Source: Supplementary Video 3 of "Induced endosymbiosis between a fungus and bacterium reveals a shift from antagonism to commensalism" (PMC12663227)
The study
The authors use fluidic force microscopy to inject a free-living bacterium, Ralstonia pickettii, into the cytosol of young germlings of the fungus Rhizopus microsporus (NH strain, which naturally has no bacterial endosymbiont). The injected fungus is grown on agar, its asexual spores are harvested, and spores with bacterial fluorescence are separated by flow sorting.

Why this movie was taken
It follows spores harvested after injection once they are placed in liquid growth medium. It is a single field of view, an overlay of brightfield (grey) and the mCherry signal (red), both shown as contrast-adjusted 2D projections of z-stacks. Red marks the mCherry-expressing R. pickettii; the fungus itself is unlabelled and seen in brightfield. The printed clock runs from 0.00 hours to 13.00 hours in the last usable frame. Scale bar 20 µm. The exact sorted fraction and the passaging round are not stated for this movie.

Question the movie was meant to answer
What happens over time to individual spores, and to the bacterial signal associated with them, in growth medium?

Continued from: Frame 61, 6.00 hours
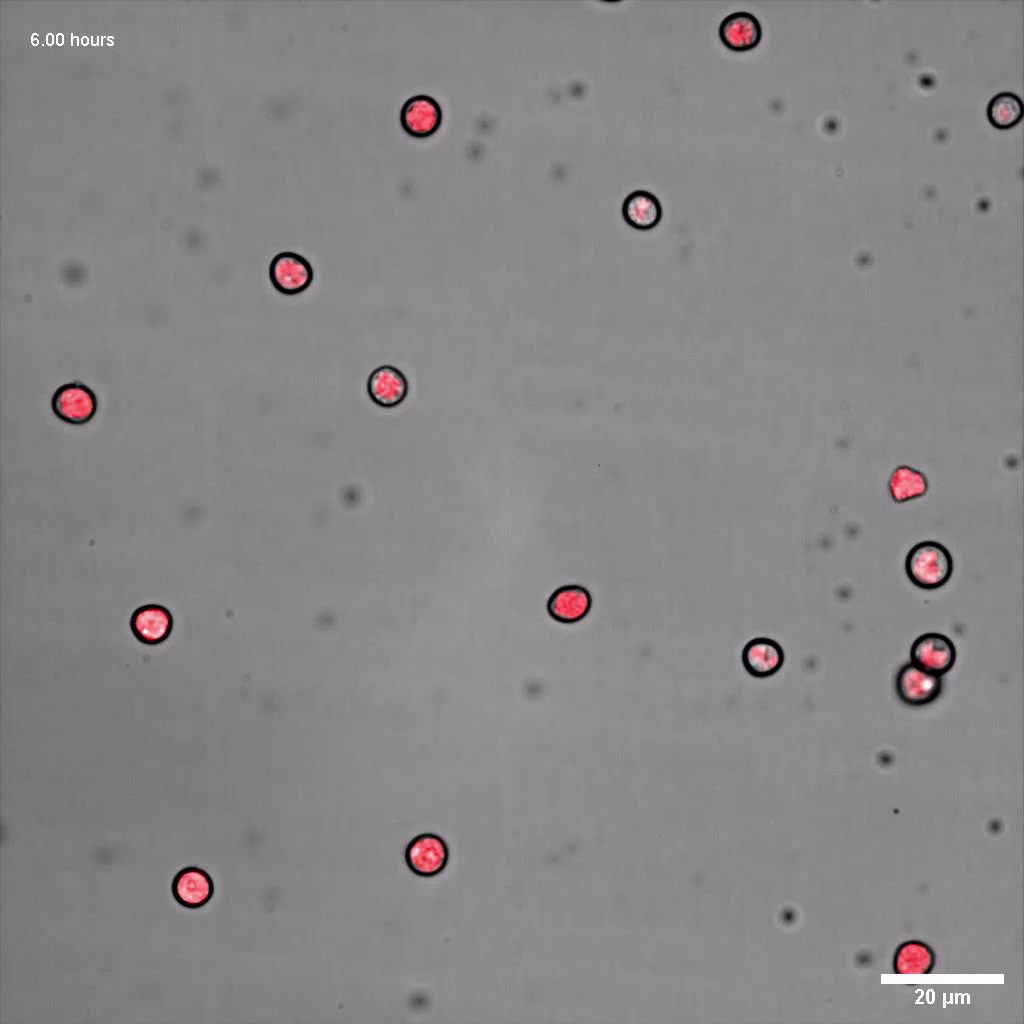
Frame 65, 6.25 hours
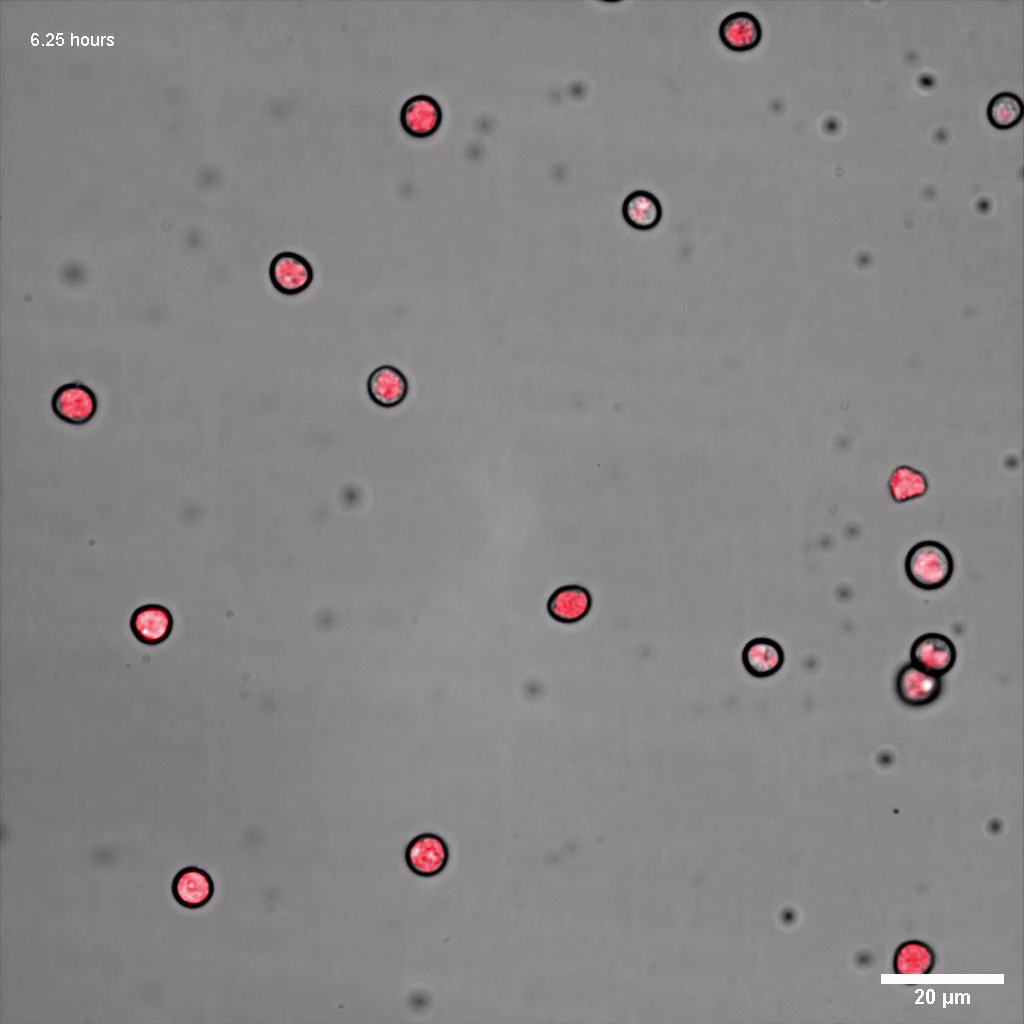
The swelling spore above the touching pair continues its slow, even expansion: its round wall outline is wider by at most about 0.1 to 0.2 µm. That is too little to trust alone, but it agrees with the trend since 5 hours. It has no bulge or germ tube, so its growth is probably still spread over the whole wall and not yet focused at one tip.

Inside it, the uneven bacterial cluster has closed up into a smoother central mass, with the bacteria-poor cytoplasm now mainly a crescent along one side. Its contents thus regroup within about 15 minutes, whereas the upper spore of the touching pair keeps its dark, bacteria-poor region in place. The growing spore's cytoplasm may be more fluid, although slight rotation or focus could contribute. The change in arrangement brings no clear gain in mCherry signal, so it is not evidence of multiplication.

The other spores, including the angular one, remain ungerminated and unswollen, with no visible bacterial escape.

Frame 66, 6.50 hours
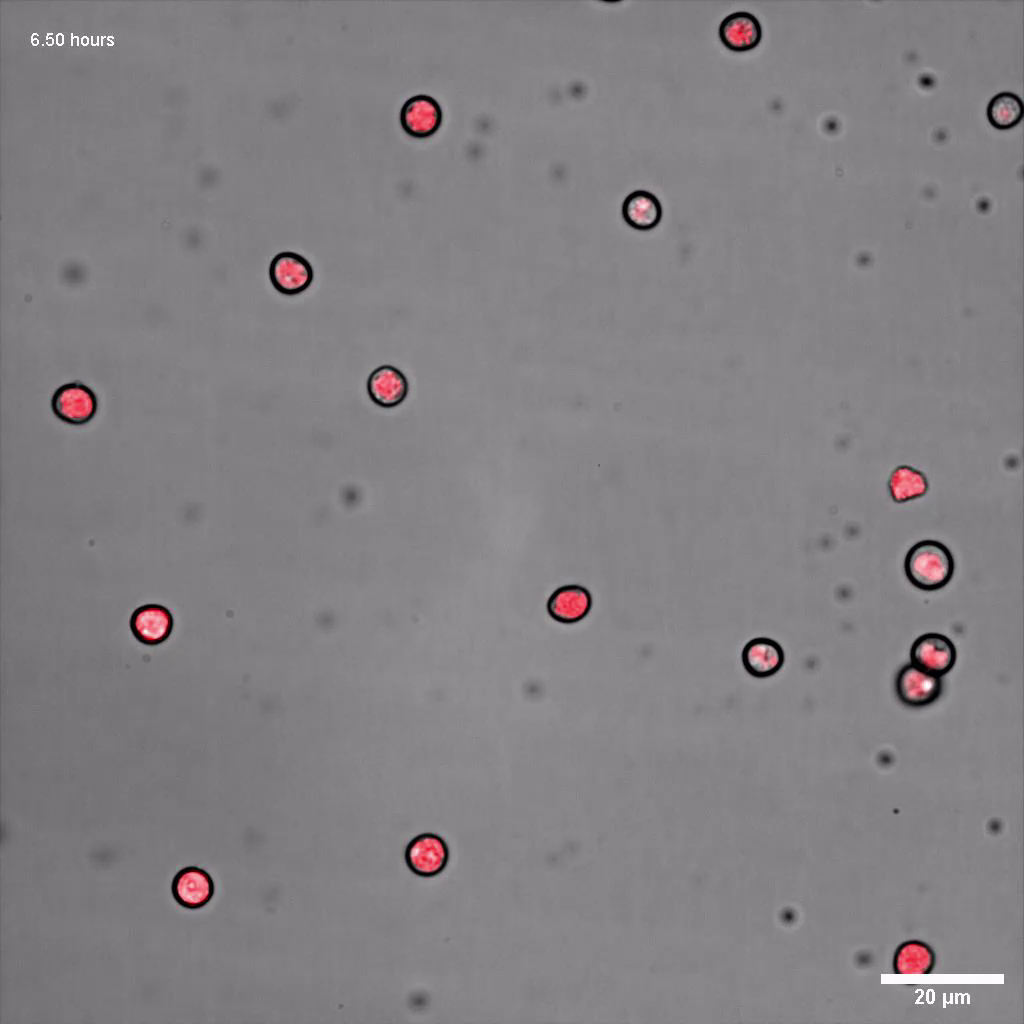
The swelling spore above the touching pair is still in its even, unpolarised growth phase: it remains round with no bulge. Any widening in these 15 minutes is at most about 0.2 µm, though it fits the slow, steady trend since 5 hours. Its host cytoplasm has rearranged again. The bacteria now sit as a compact mass off to one side, and the labelled-poor cytoplasm has opened into a wider zone along the opposite edge. The mCherry signal gathers and shifts without clearly brightening in this interval, so the bacteria are probably being carried or displaced by moving cytoplasm or an enlarging vacuole. Rotation of the spore could look similar.

In two well-loaded spores on the far side of the field, mCherry is slowly rising and reaching further into the dark wall zone, a trend since about 5 hours, while other well-loaded spores fade slightly. Their bacteria may be starting to multiply, or label may be leaking from them. The other spores, including the angular one, stay ungerminated and the same size, and the upper spore of the touching pair keeps its dark, bacteria-poor region. No bacteria visibly escape. After 6.5 hours, one of about 17 spores has clearly begun to swell, so dormancy or impairment still dominates, with no uninfected control to tell these apart.

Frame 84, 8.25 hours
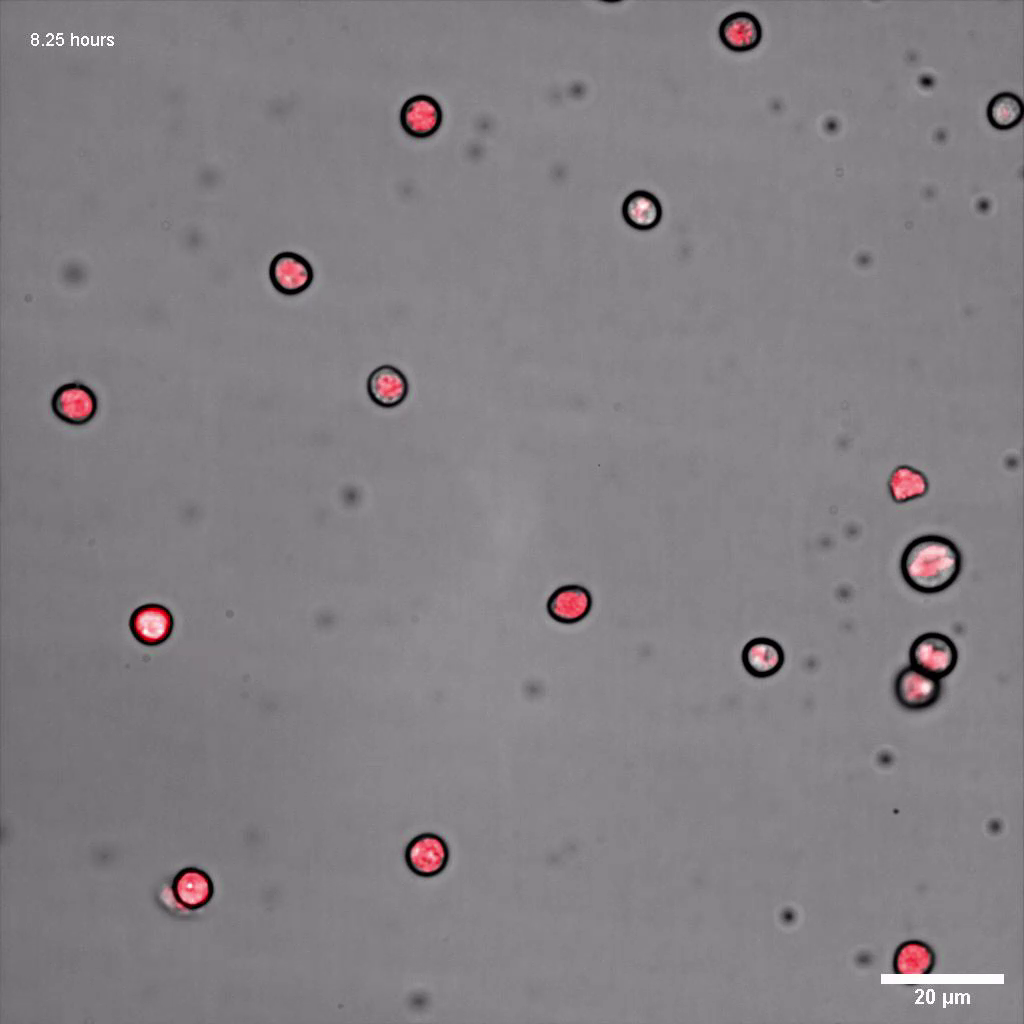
The swelling spore above the touching pair keeps growing at about 0.9 µm per hour, close to its recent pace. Its outline widened from about 8.2 to 9.8 µm, roughly 70% more volume if spherical. It is now slightly oval but has no germ tube. Its bacteria first gathered into a band across the middle between clear zones, and the total mCherry fell; they then spread into a broader, streaked mass and the signal rose above its earlier level. Enlarging vacuoles or cytoskeletal strands may be shaping this, and multiplication may contribute, but packing alone changes the projected signal.

A heavily loaded, unswollen spore on the far side of the field gained a granular tuft outside its wall by 7.25 hours, with mCherry first at its base and then within it. This is the first candidate for bacterial escape, perhaps through a local wall breach. The spore kept its size, and its own mCherry has been rising, not emptying, which suggests bacteria were multiplying inside beforehand. Attached drifting material remains possible.

In the spore above the tuft-bearing one, mCherry has brightened up to the wall and the outline has rounded, suggesting multiplication or leaked protein. In several other spores, including the one beside the touching pair, the signal keeps fading faster than in their neighbours. The upper touching spore may be starting to swell. The others remain in lag.

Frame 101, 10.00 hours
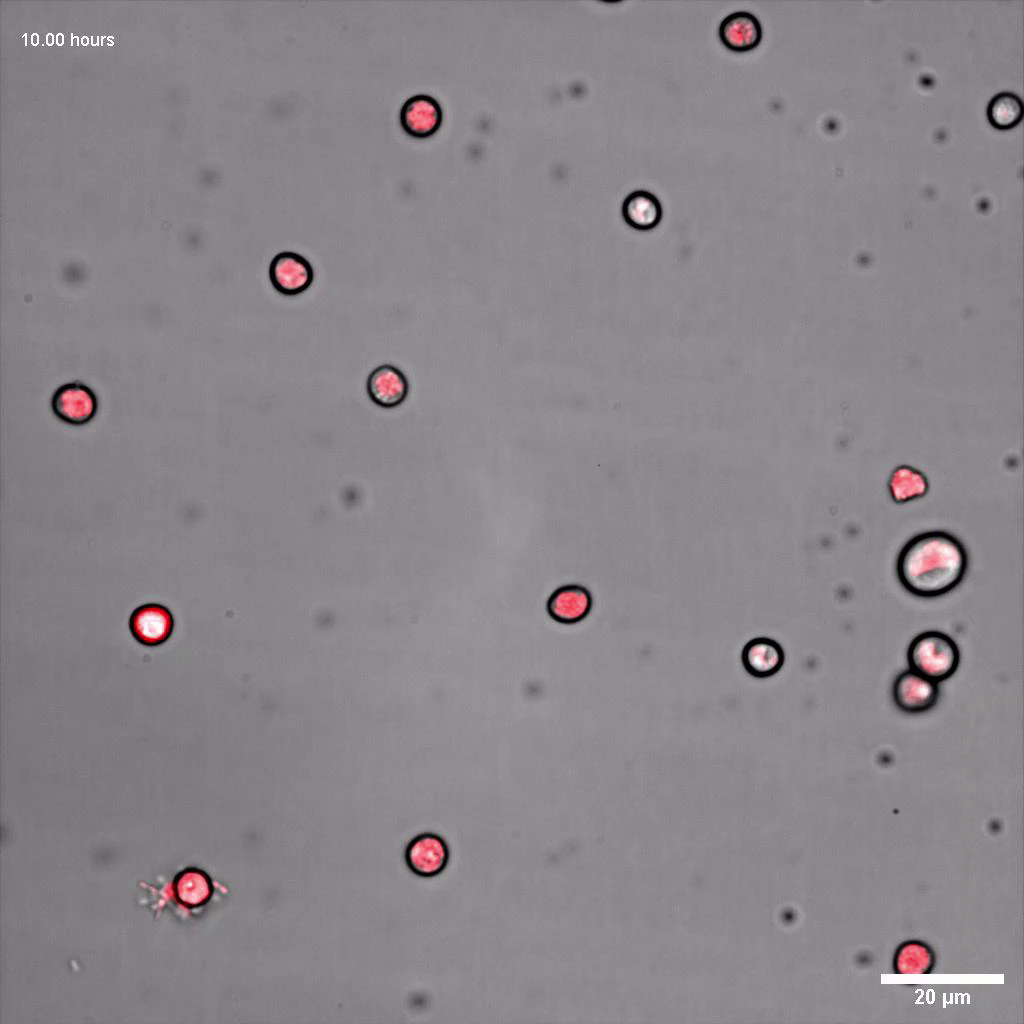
Two outcomes are now diverging: fungal growth in some spores, bacterial escape at another. The spore above the touching pair keeps swelling, from about 9.5 to 11 µm, roughly half again the volume. It remains oval without a germ tube. Its mCherry signal is spread as a diffuse mass beside a persistent clear, vacuole-like zone. The upper touching spore has joined it, widening from about 7.7 to 8.5 µm while its bacteria-poor region shrinks to a notch, so delayed germination is not confined to one spore.

At the tuft-bearing spore, the loose material has grown into distinct mCherry-positive rods radiating from several sides. This supports bacterial release followed by multiplication in the medium, and makes drifting debris unlikely. The spore itself stays unswollen and labelled, so any breach is probably local. Some rods, including one farther away, show little mCherry; weak expression, movement between exposures or contamination could explain this. The remaining spores are still ungerminated.

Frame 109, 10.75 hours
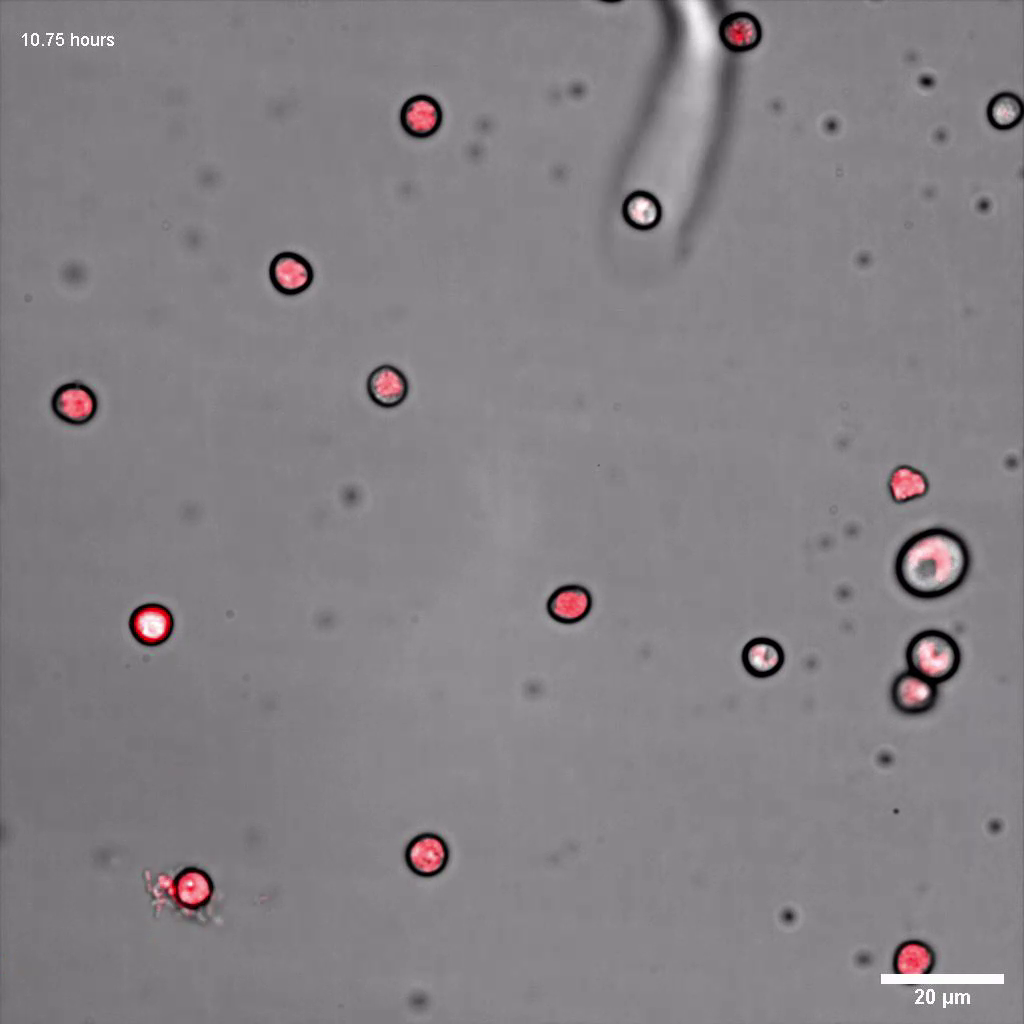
A germinated fungal cell has now entered from outside the field: a broad, out-of-focus hypha appears at the edge at about 10.25 hours and advances some 25 µm between 10.5 and 10.75 hours, nearly 2 µm per minute. This is polarised tip growth, probably sustained by turgor and by secretory vesicles delivering wall material to the apex. The medium therefore supports filamentous growth, so nutrients alone do not explain the arrested spores. The hypha's parent spore is unseen, and although no mCherry is evident, defocus prevents calling it bacteria-free.

The largest swelling spore widens modestly, to about 11.5 µm, still without a germ tube. Its clear zone has rounded into a vacuole-like body, with the mCherry-labelled contents curving around it. The upper touching spore grows only slightly.

Around the leaking spore, rods extend outward, then sit closer in, while detached, weakly labelled rods change position or disappear. Swimming or drift therefore redistributes them, with no clear net multiplication in this interval.

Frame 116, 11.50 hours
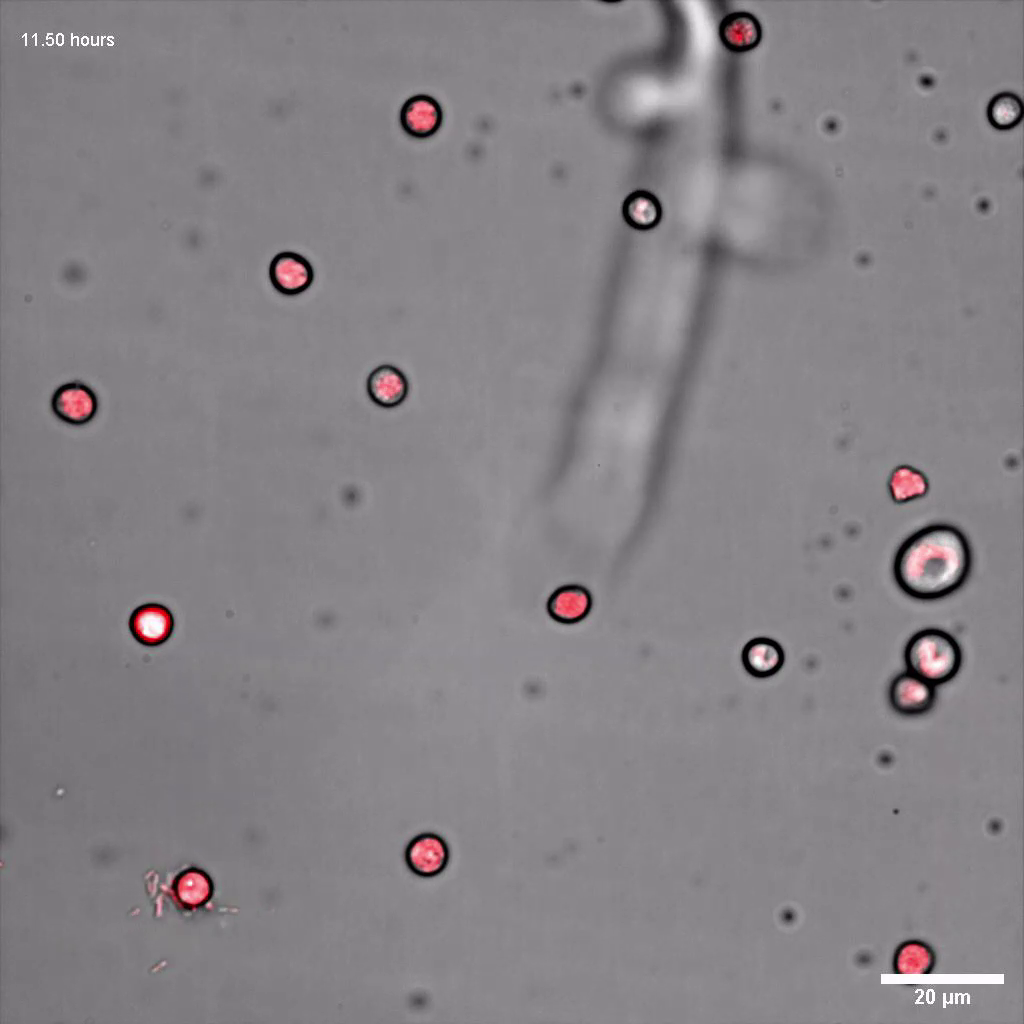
The hypha has moved from simple extension to branching. Its tip advances roughly 50 µm in 45 minutes, slowing from about 1.6 to 0.9 µm per minute as side branches emerge. One appears as a faint lateral bulge at 11 hours; by 11.25 hours it is a rounded outgrowth, joined by another on the opposite flank. Each probably marks a new apex receiving secretory vesicles and wall material. Sharing these supplies could slow the leading tip, although growth out of focus could also shorten its apparent advance. No mCherry is evident in this blurred hypha.

The largest swelling spore reaches only about 12 µm, its labelled contents still curved around the vacuole-like body and no germ tube formed. The upper touching spore widens slightly.

At the leaking spore, separate rods appear farther away and change position, consistent with swimming or drift. Several now carry clear mCherry, strengthening their identity as released *R. pickettii* and weakening the contamination explanation for them. The other spores remain arrested.

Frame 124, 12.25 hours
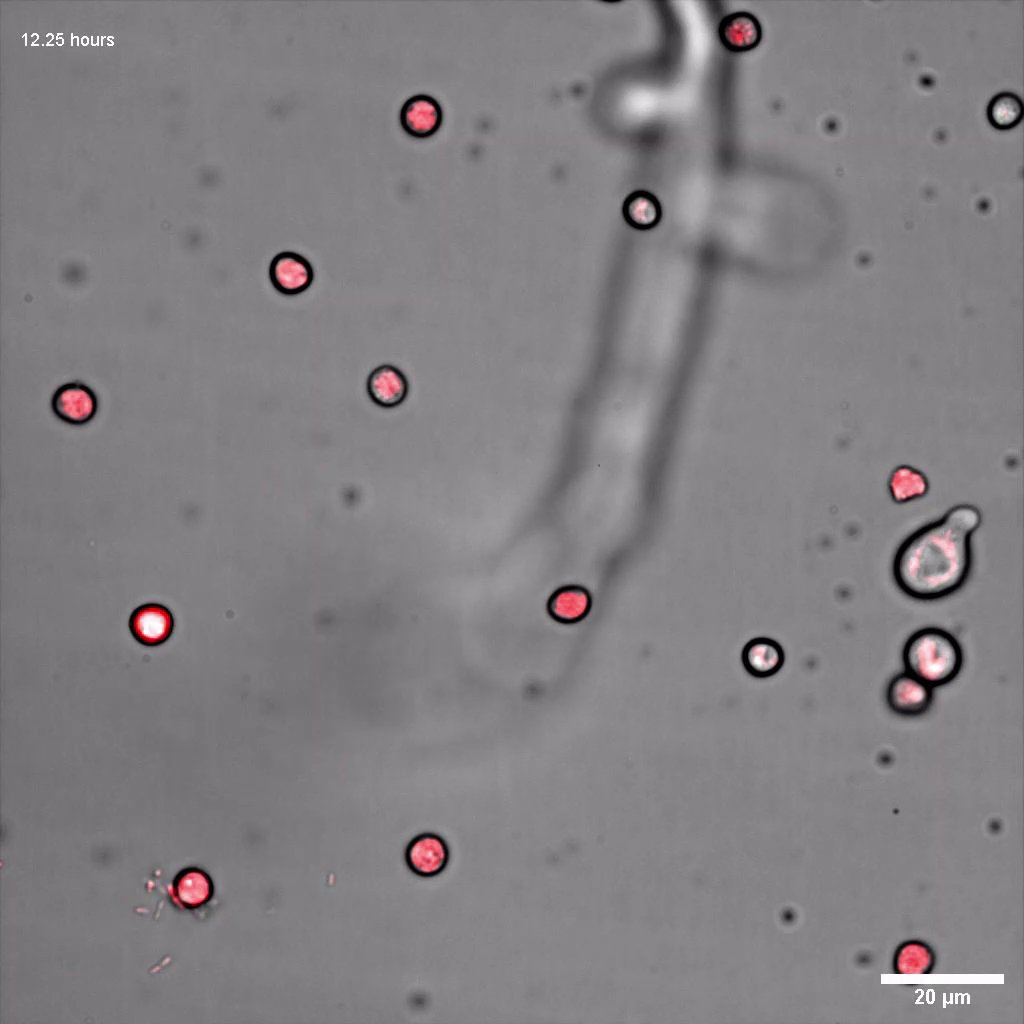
The largest swelling spore has germinated: after hours of even growth, it has broken symmetry and sends out a germ tube. Its wall tapers on the side facing the angular spore by 11.75 hours. A narrow tube emerges there by 12.00 hours and reaches about 5 µm by 12.25, while the body stays about 12 µm wide. Wall synthesis and vesicle delivery have thus probably been redirected to one site. Carrying *R. pickettii* therefore does not prevent germination. The mCherry signal now lies in streaks around the central vacuole-like zone, some near the neck, but none is evident in the tube, so the bacteria have not yet visibly followed the growth.

The upper touching spore keeps swelling, to about 10 µm, still without a tube. The blurred hypha advances another 15–20 µm by 11.75 hours, then turns aside, and a broad out-of-focus shadow spreads ahead of it. Its tip is therefore probably still growing, but out of the imaged depth.

At the leaking spore, the cluster of rods thins while single labelled rods appear up to about 20 µm away, which favours dispersal over local accumulation. The other spores stay arrested.

